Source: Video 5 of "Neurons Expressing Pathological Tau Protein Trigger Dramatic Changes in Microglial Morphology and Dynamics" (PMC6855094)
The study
The authors image microglia, the resident macrophages of the brain, live in transgenic zebrafish. They compare fish without diseased neurons with fish whose neurons express a human mutant Tau protein (hTau P301L) that causes tauopathy, looking at cell shape, movement and phagocytosis.

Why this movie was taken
It is the close-up from the wild-type (control) condition, without mutant Tau. It shows one microglial cell in the optic tectum of an anaesthetised, agarose-mounted 7 days post-fertilization Tg(ApoE-eGFP) fish, in which microglia carry GFP (green). It is a single-panel three-dimensional reconstruction made from a confocal time-lapse, with a transparent surface over the cell and a tracking line following the cell body; the colour bar labelled Time goes with the track. Frames are stated to be 20 s apart; the printed clock runs from 0 to about 27 min 23 s. Scale bar 10 µm.

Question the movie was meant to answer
How do the cell body and the processes of a microglial cell behave over time in a wild-type brain?

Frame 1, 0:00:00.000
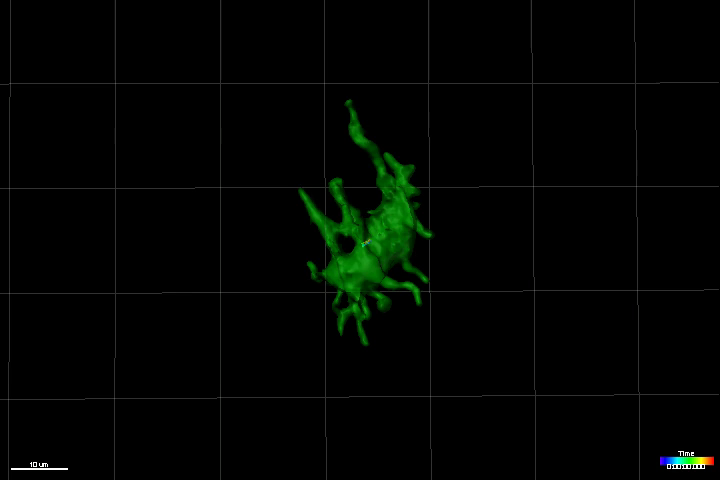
This is a microglial cell, the brain's resident macrophage, in the optic tectum of a 7-day-old zebrafish larva without mutant Tau. GFP driven by the ApoE transgene fills its cytoplasm, so the reconstructed surface reports the cell's outline; the surrounding neurons, neurites and vessels are present but unlabelled. In healthy brains, microglia typically keep the soma in place while processes extend and retract, sampling nearby neurons for debris, dying cells and signals such as extracellular nucleotides. In other zebrafish larvae the finest of these are actin filopodia, whereas the thicker branches contain both actin and microtubules (PMC9674339). The movie asks how soma and processes share that work here, as a baseline for brains with diseased neurons.

At the start the cell is branched, in a surveying form rather than rounded up. A broad, two-lobed body carries roughly a dozen processes pointing in many directions, the longest reaching about 15 µm, others short, forked or blunt-tipped. The swollen tips could be small phagocytic cups or just thickened ends, which one frame cannot decide. Two process bases enclose a round gap, perhaps around an unlabelled neighbour, though overlap in depth could also produce it. The soma's track, apparently already drawn for the whole recording, spans only about 2 µm, suggesting that the body will barely travel and that any exploring must come from the processes.

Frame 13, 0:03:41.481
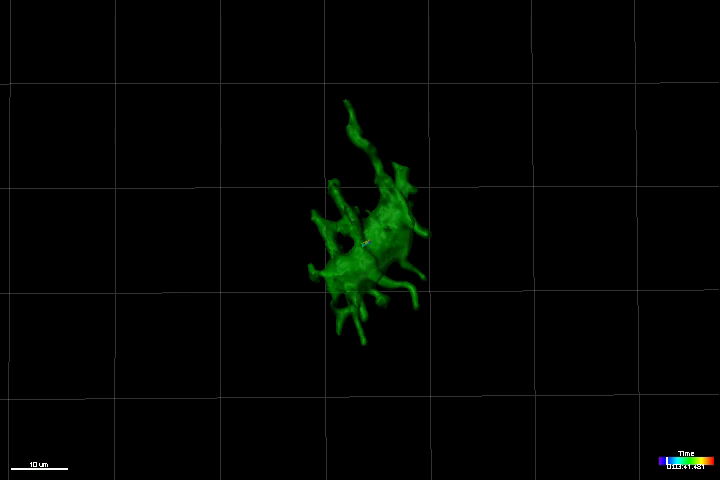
The microglial cell is remodelling single processes while its body stays anchored. The long, tapered process beside the round gap pulls back about 4–5 µm. It creeps back by only 1–2 µm over the first three minutes, then loses roughly 3 µm in about 40 s, ending with a blunter tip. A pointed branch on the opposite lobe thins from about 2:00 and by 3:41 has shortened to a small point. The longest process barely changes, and the curved process on the far side holds its length, so this is not a whole-cell collapse.

Such selective, abrupt shortening suggests local control: probably the tip lost its adhesion or a favourable cue, and loss of actin or microtubule support, perhaps with actomyosin pulling, then drew it in. At roughly 4 µm per minute the fast step resembles the retraction of thicker, microtubule-containing branches measured in other zebrafish microglia (PMC9674339). No cytoskeleton or adhesion is labelled here, and no cargo is seen, so retraction after sampling cannot be told from retrieval of something captured. The small side process, at first linked to the body by a barely detectable thread, is joined by a thicker neck after about 2:30, perhaps through cytoplasm flowing into it. The gap persists, consistent with an enclosed neighbour but not proof of one.

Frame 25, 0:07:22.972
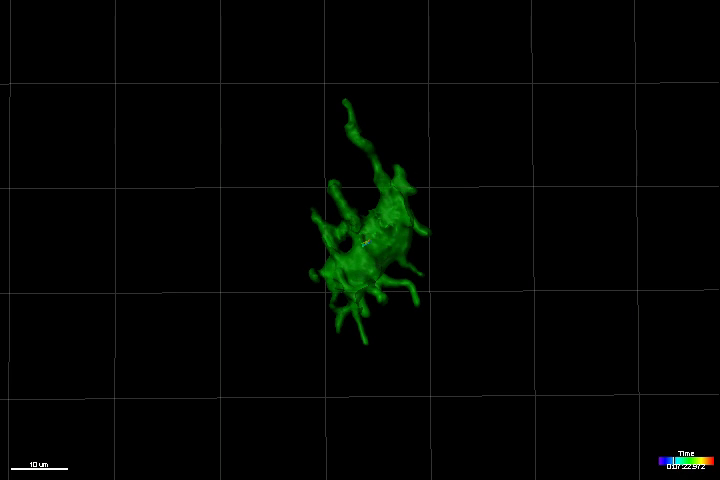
The microglial cell is in a quieter phase, holding its body and nearly all its arbor in place while it remodels one small process. The soma still does not visibly travel, and the longest, curved and lower processes keep their length to within about a micron, so the earlier retraction has not spread to the rest of the cell.

The short side process loses its upturned tip and rounds into a bulb about 1–2 µm across. Its neck thins over the interval until the bulb appears separate, so the earlier thickening was transient and gives little support to sustained cytoplasmic inflow. Probably a fine tether persists with too little GFP for the surface reconstruction to capture: a barely detectable thread joined the same process in the first two minutes, faded in and out, and then thickened again. True shedding of a fragment remains possible but is the weaker reading. Cytoplasm may have drained into the body as local cytoskeletal support weakened.

The gap beside the soma ends narrower and rounder, but its edge fluctuates throughout, so these frames do not show engulfment.

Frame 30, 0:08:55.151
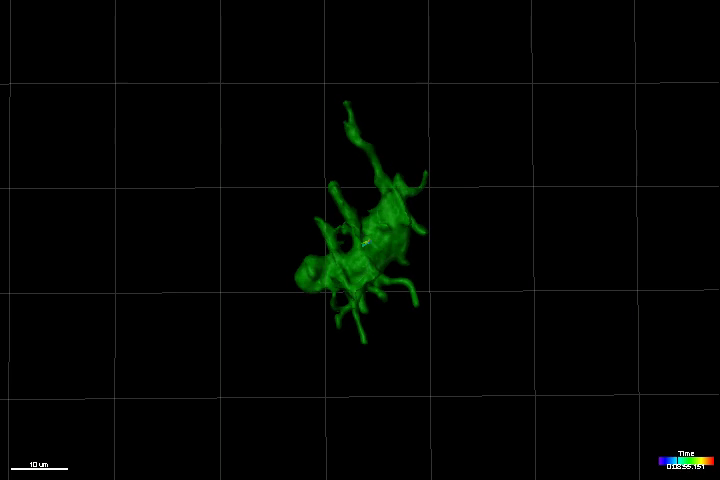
The microglial cell turns its small side bulb into a large swelling while the soma stays in place, possibly beginning to engulf something. The bulb is visibly rejoined to the body within about 20 s, which favours the thin-tether explanation over shedding. It changes little until about 8:00, then expands over the next minute into a rounded, thick-necked structure about 6–7 µm across. It is pointed while advancing, then rounds up and draws back slightly.

Such localised growth probably combines actin-driven membrane protrusion with cytoplasm flowing in. The dimpled surface fits a phagocytic cup closing around an unlabelled target, and zebrafish microglia are known to engulf dying neurons at branch tips. A bleb or broad lamella could look similar, and no cargo is visible.

Elsewhere, one short branch on the opposite lobe grows into a slender hook, gaining about 4 µm, while another shortens by 2–3 µm. The longest process holds, so each branch still behaves independently.

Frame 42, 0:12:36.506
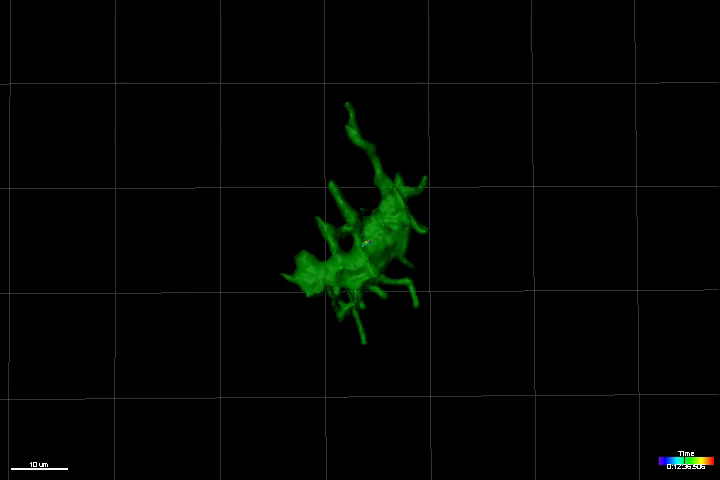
The microglial cell keeps its side swelling for more than three minutes and gradually turns it from a smooth knob into an exploring front, while the soma stays anchored. The swelling remains about 5–7 µm across, flattening briefly into an angular shape around 10:09–10:27. From about 10:30 it holds a thin spike, up to about 3 µm long, on its underside for nearly two minutes. In the last 40 s or so that spike shortens, the outline becomes cornered and a second thin spike reaches 2–3 µm beyond the outer edge.

This lifetime argues against a simple bleb, which in other cells expands within about 30 s and retracts within a minute or two (PMC4632591). The corners and spikes fit actin-rich lamellar and filopodium-like protrusion, probably probing for local cues. The earlier dimple is gone and nothing visibly moves toward the soma, but the reconstructed surface would hide an internal vacuole, so a cup that has closed or opened again cannot be excluded.

The forked branch beneath the swelling shortens by about 1 µm and rearranges its loop; the longer processes barely change. Remodelling therefore stays concentrated on this side of the cell.

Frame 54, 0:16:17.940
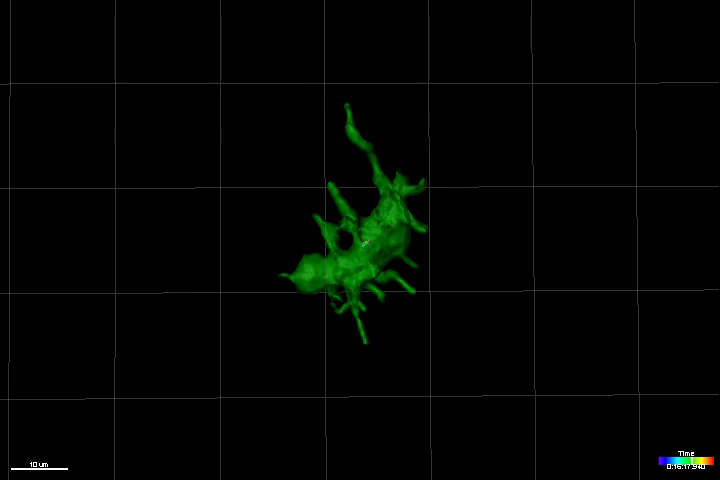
The microglial cell keeps its side swelling as a persistent compartment that repeatedly sends out a fine probe, while the soma stays anchored. The corners seen at 12:36 did not last: the swelling is rounded again within about 40 s and its spike shrinks to a nub. From about 14:30 a point regrows at nearly the same place, becoming a thin spike about 3 µm long that persists to the end.

Return to one site suggests that the local actin-nucleating machinery, or an outside cue, persists there. A filopodium-like sampling probe fits best, though actin is unlabelled. The swelling could be a cytoplasmic reservoir or could enclose cargo; its outer surface alone cannot tell these apart.

On the opposite side, the curved process keeps its shape until about 14:00, then straightens its bend and draws its tip in by about 2 µm, more gradually than the first abrupt retraction. The process beside the gap gains a fine tip of about 1 µm. Beneath the swelling, the forked branch thins one arm and its loop is opening by 16:18; it had outlined a loop since the start without visibly closing on anything. Slow withdrawal and new probing thus coexist in the cell.

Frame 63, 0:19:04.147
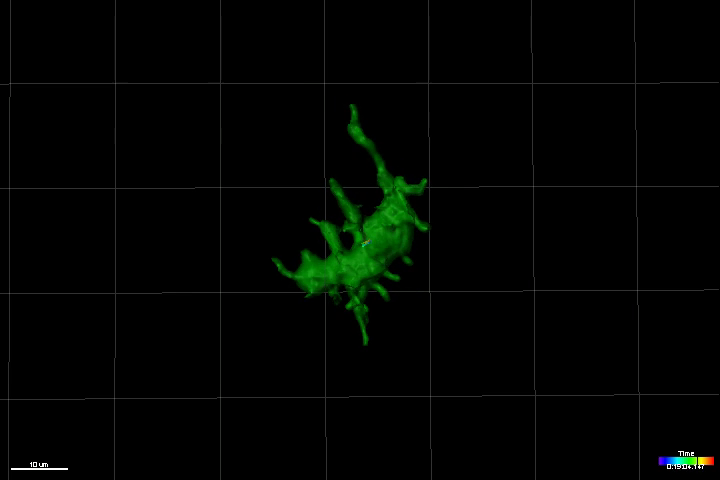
The microglial cell is turning its rounded swelling into a multi-pronged sampling front while the soma stays anchored. The earlier probe withdraws almost completely by about 17:13, then regrows more than 3 µm at the same site within about 20 s, its tip briefly forked. By 19:04 it is a curved process about 5 µm long. A finer point persists on the swelling's lower edge, and in the last 40 s or so a blunt projection rises about 2 µm from its upper edge.

The regrowth runs at about 10 µm per minute, close to the actin filopodia of other zebrafish microglia (about 12) and faster than their microtubule-containing branches (about 6; PMC9674339). Its recurrence strengthens the case for a lasting local cue or actin-assembly site, and the probe is probably maturing into a small branch supplied with cytoplasm. The swelling's loss of roundness favours a deformable cytoplasmic reservoir over a large, stiff cargo, without excluding a soft one.

Meanwhile, the curved process on the far side loses about 2 µm in the first 40 s and roughly another micron by 19:04, leaving a short stub, so its withdrawal sped up and then slowed. The forked branch beneath the swelling finishes opening its loop and leaves short stubs. Growth and retraction may draw on shared membrane and actin, but coincidence is equally possible.

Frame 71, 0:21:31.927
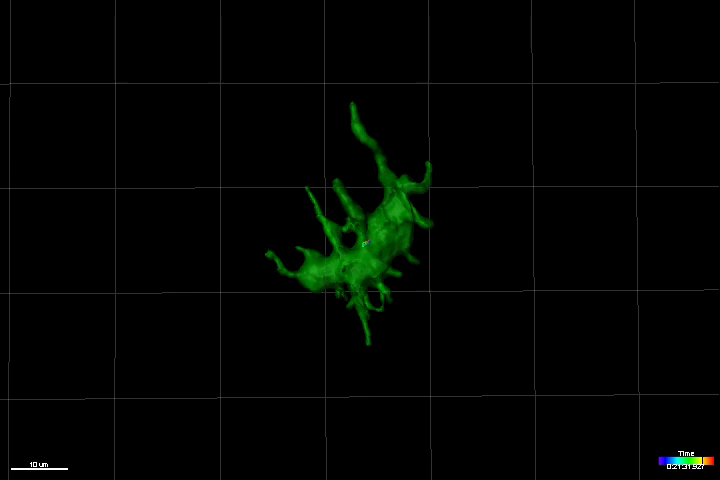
The microglial cell switches to outgrowth in several processes at once while its soma stays anchored, re-exploring some territory it had given up. The process beside the gap, which had retracted early on, sends out a slender extension of about 5 µm, mostly between 19:22 and 20:18, and its tip returns to within about a micron of where it stood at the start. The hooked branch on the opposite lobe lengthens more gradually by about 2.5 µm. The curved far-side process does not recover and stays a stub of about 3 µm, so regrowth is selective. Retraction beside the gap was not a permanent loss; probably actin assembly restarted at the surviving stump, perhaps along a path still favourable for growth.

On the swelling, the blunt upper projection narrows into a spike while the lower point disappears, so the cell is refining its probes rather than simply adding them. The older probe gains about 1–2 µm and ends in a small bulb. In other larval zebrafish tecta, microglia form bulbous endings on active neurons (PMC4717304), but one late appearance here cannot establish contact.

Among the lower processes, a side branch grows out from about 20:18 and curves toward a neighbouring stub; at 21:32 a thin bridge joins the two into a loop around a space about 4 µm across. This could be a cup closing around an unlabelled target, two branches touching, or overlap in depth.

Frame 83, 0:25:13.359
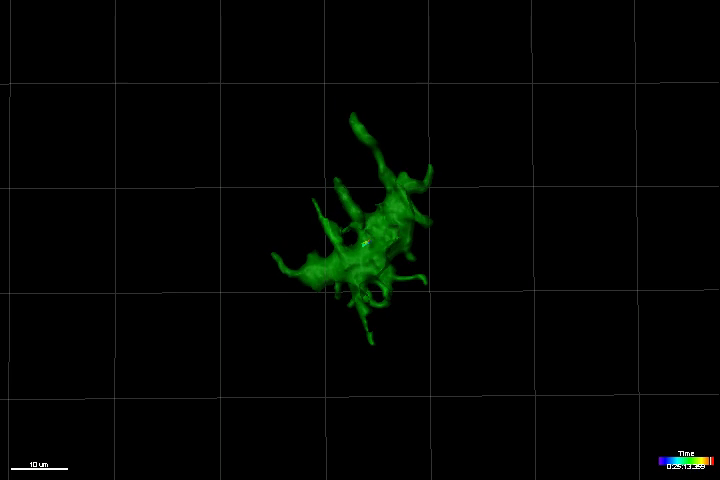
The microglial cell re-extends its curved far-side process while trimming others, its soma still anchored. The stub left by the earlier withdrawal shrinks further until about 24:00, its base broadens into a small sheet by 24:18, and by the next frame a thin process has shot out about 4–5 µm, reaching roughly 7–8 µm. That matches the process's old reach, but along a track about 4 µm away, so the cell returns to neighbouring tissue from a nearly unchanged site. The new process could be the stub itself or an offshoot of its base. Such speed fits a filopodium-like burst of actin assembly, probably triggered by a local cue, although a thin process swinging into view or crossing the detection limit could exaggerate it.

The process beside the gap holds its regrown length for about three minutes, then gives back about 2 µm, mostly after 23:20. The longest process, stable until now, shortens by about 2 µm, mostly after 24:00. Growth and withdrawal thus overlap, compatible with shared membrane or actin but not proof of it.

On the swelling, the upper spike shrinks to a blunt corner and the older probe loses its bulb, which weakens the case for a lasting neuronal contact. The loop among the lower processes thickens and persists for several minutes, so it was not a fleeting overlap, but engulfment remains unshown.

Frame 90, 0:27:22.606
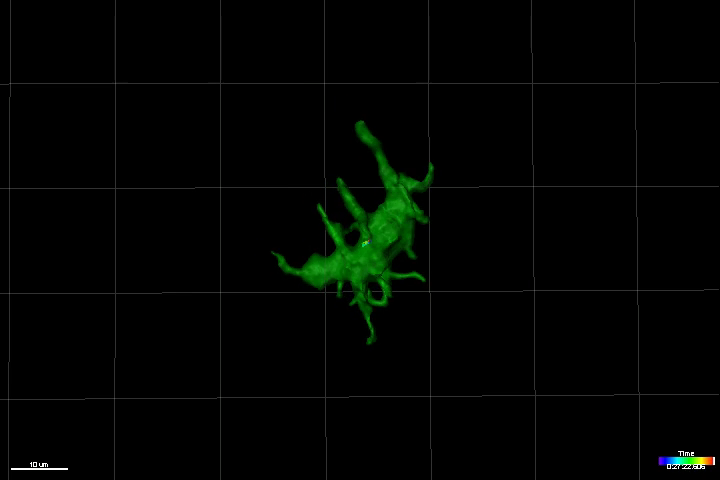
The microglial cell ends the recording in a quieter spell, keeping its soma and most of its arbor in place while a few tips adjust. The longest process continues its slow withdrawal, losing about 2 µm more and ending thicker and blunter, as if cytoplasm is gathering in a shortening branch. The process beside the gap gives back roughly another micron but still reaches slightly beyond its earlier stump. The re-extended curved process keeps its reach and only flexes, so its burst produced a branch lasting nearly three minutes.

The swelling is still present, though slimmer and more tapered than at its peak. Its probe thins at its tip and briefly reaches about 1 µm further around 26:27, probably a fine filopodium-like extension. At that moment the lowest process seems to lose its outer part, but this returns in place within about 20 s, so the thin segment probably fell below the surface threshold.

The loop persists for almost six minutes in all without visibly closing or moving inward. If it is a cup, it would count as an aborted one by the criterion used in other zebrafish microglia, where about 40% of attempts fail (PMC9674339); two touching or overlapping branches remain as likely. Across 27 minutes, this control cell explores through separately remodelled processes around a nearly stationary soma, a pattern consistent with surveillance.

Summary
Microglia survey the brain by holding the cell body in place while separately controlled processes, built on actin and in thicker branches also microtubules (PMC9674339), sample the surrounding tissue. Here GFP shows cytoplasm only, so cytoskeleton, neurons and cargo remain inferred. From 0:00 to 3:41 the process beside the gap lost about 4–5 µm, mostly in a fast step, while most others held. By 7:23 a small side process had rounded into a bulb that looked detached, but it soon rejoined the body. Between about 8:00 and 8:55 it expanded into a swelling 6–7 µm across, which persisted to the end, becoming more tapered. The swelling repeatedly extended a probe from nearly the same site, and by 19:04 this had become a longer branch. Between about 14:00 and 19:00 the curved far-side process withdrew to a stub. From about 19:20 to 21:32 the process beside the gap regrew to its starting reach, the hooked branch lengthened, and two lower branches formed a loop that lasted to the end. After 24:00 the curved process re-extended by 4–5 µm within about 20 s, while the longest process shortened by about 4 µm by the end. The soma stayed anchored throughout.

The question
In this wild-type brain, the microglial soma is almost stationary, with a track spanning about 2 µm over 27 minutes, while its processes extend, retract, swell and regrow separately. Comparing 0:00 with 7:23 shows selective retraction around a fixed body; 16:18 shows the new swelling and probe; 21:32 shows regrowth beside the gap; 25:13 shows the curved process restored; 27:22 shows a changed arbor around the same soma. The movie answers clearly for this cell, but only partly for wild-type microglia generally, because it shows one cell for under half an hour. It cannot show how mutant Tau changes this behaviour, and it does not demonstrate phagocytosis.

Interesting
First, a thin side process became a long-lived swelling that deformed and grew branches. It could be a cytoplasmic reservoir, a broad lamella or a phagocytic compartment. I am confident of the change, but unsure of its identity. Co-imaging microglial F-actin, a PI3P or lysosome reporter and labelled neurons would separate these, and would also show whether the late loop is a stalled cup.

Second, outgrowth returned to old sites: the swelling's probe regrew at one place, and the process beside the gap and the curved process regrew from their stumps. This could reflect lasting external cues or local cytoskeletal sites. Recurrence is clear, the cause uncertain. Imaging neuronal calcium alongside the microglia, locally releasing ATP and blocking P2Y12, which in rodents drives directed outgrowth but not baseline surveillance (PMC5783715), would test a cue; an Arp2/3 or formin inhibitor would test the actin machinery.

Third, growth and withdrawal overlapped late in the movie, as the curved process shot out and the longest process shortened. They may share limited membrane or actin, but coincidence is plausible and my confidence is low. Correlating branch lengths and volumes across many cells, then laser-ablating one branch and measuring the others, would test this.

